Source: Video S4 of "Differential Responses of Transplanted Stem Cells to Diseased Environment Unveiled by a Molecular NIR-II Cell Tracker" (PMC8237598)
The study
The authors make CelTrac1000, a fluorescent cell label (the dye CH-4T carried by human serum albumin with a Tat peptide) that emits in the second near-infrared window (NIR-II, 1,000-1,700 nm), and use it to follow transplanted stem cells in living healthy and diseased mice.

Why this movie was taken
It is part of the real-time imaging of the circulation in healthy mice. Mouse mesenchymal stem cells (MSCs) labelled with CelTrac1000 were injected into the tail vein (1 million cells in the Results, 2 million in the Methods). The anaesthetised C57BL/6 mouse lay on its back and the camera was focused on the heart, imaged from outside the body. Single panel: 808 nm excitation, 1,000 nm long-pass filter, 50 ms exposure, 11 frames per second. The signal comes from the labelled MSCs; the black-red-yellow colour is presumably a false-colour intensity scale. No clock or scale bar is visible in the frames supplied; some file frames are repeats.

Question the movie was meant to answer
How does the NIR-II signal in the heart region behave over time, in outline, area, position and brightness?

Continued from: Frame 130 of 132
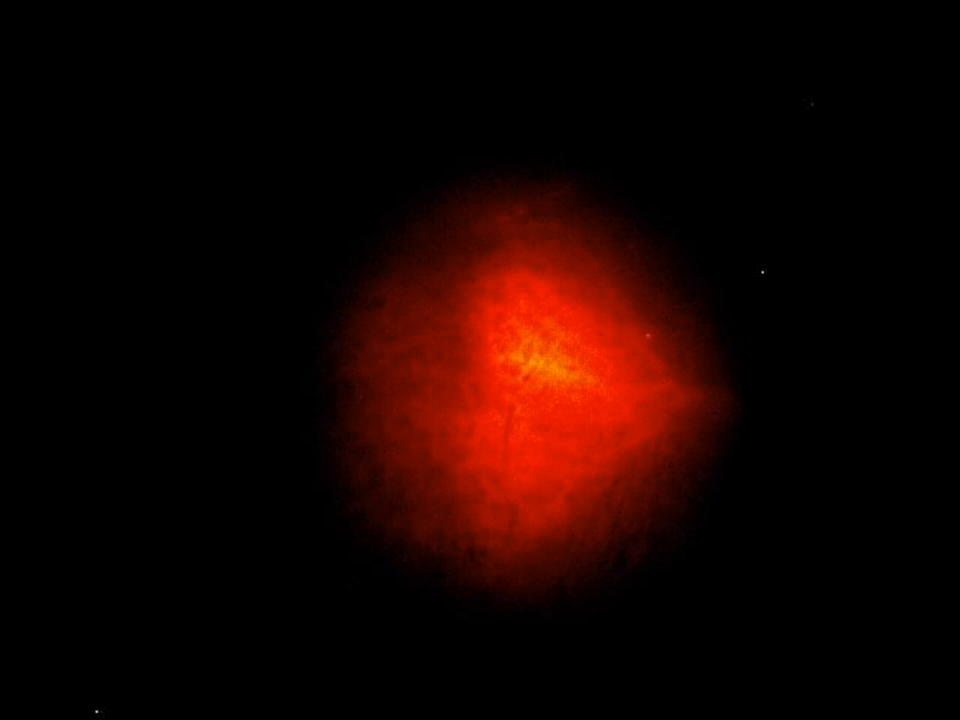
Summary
MSCs injected into the tail vein travel through the right heart to the lungs, where other work shows that most lodge (PMC8322774). Here the labelled pool is already in the chest at frame 1, which catches the chest still settling, probably from an earlier breath. The pool then holds one resting form, an oblique core inside a tapered wedge, interrupted by five full excursions, at about frames 22, 46, 70, 97 and 121. In each, the core first opens into a broader, two-part band and the wedge widens while its narrow end draws back; it then regathers with a brighter peak, recoils and pauses. In the first four breaths the skin marks reach their farthest point one exposure after the core first opens fully.

The most likely driver is breathing: inspiration displaces the heart, lungs and chest wall, and passive expiration returns them. Each exposure fills three file frames, so the movie lasts about 4 seconds and the cycle about 0.75 seconds, or 80 per minute. The pool is enlarged for about 0.2–0.3 seconds of each cycle, like the snatched breaths of anaesthetised mice (PMC6154312). The resting forms at frames 19, 67 and 130 are much alike and the displayed signal in the pauses stays within about 5%, so the same label is probably carried out and back, with little net arrival or loss.

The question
The movie answers this partly. The signal changes in repeated, brief excursions from a steady rest. When the core opens, the bright area grows by roughly a third to two-thirds, depending on the threshold, the peak dims, the centre extends toward and alongside the dark surface line, and the wedge widens by about a seventh as its narrow end blunts. One exposure later, in all but the fifth breath, the peak clearly exceeds its resting brightness; total displayed signal is 5–9% up during most excursions. All then recover (compare frames 19, 22, 25 and 31). The halo brightens by about a tenth, but its outer edge changes little. These values come from the false-colour display, not raw intensity.

The movie does not show that the heartbeat causes this. The rate is too slow for direct beating. Aliasing would need about 9.7 beats per second, high but possible under anaesthesia; a 50 ms exposure would then average half of each beat and spread the change over at least four or five of the eight exposures in a cycle, whereas the full shape appears and goes within two or three. The study's own lung movie (Video S3) shows the same waveform, a brief swelling and a long pause about every nine exposures. Breathing is strongly favoured, and a small cardiac contribution remains possible.

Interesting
1. The peak dims while the bright area grows (frame 97), then overshoots its resting brightness (frame 100). Inspiration may bring a second labelled region, perhaps the other lung, nearer the surface, or lung inflation may change how tissue scatters light. The change is clear, its cause uncertain. Ventilator pauses at set lung volumes, with simultaneous ECG and respiratory recording and faster imaging, would separate breath, beat and optics.

2. Skin and label are out of step. The core opens first, and the skin marks are farthest out one exposure later (frames 25, 49, 73, 100); the marks then return, partly lagging the core (frames 28, 52, 76). Deep organs may lead while skin, sliding over the rib cage, follows. I am fairly sure of the sequence, less of the mechanism. After the third breath the skin also rested short of its usual place (frames 82–94) and recovered after the fourth, perhaps a slightly fuller lung at end-expiration. Surface markers with gated micro-CT or ultrasound could test both.

3. The pool keeps its resting form across five cycles. Cells may be lodged in lung, or circulating label may be steadily replaced; free dye could also contribute. Stability over seconds is fairly secure, but its location is not. Longer imaging, a free-dye control, and microscopy of heart, lung and blood using an independent cell marker would distinguish these.

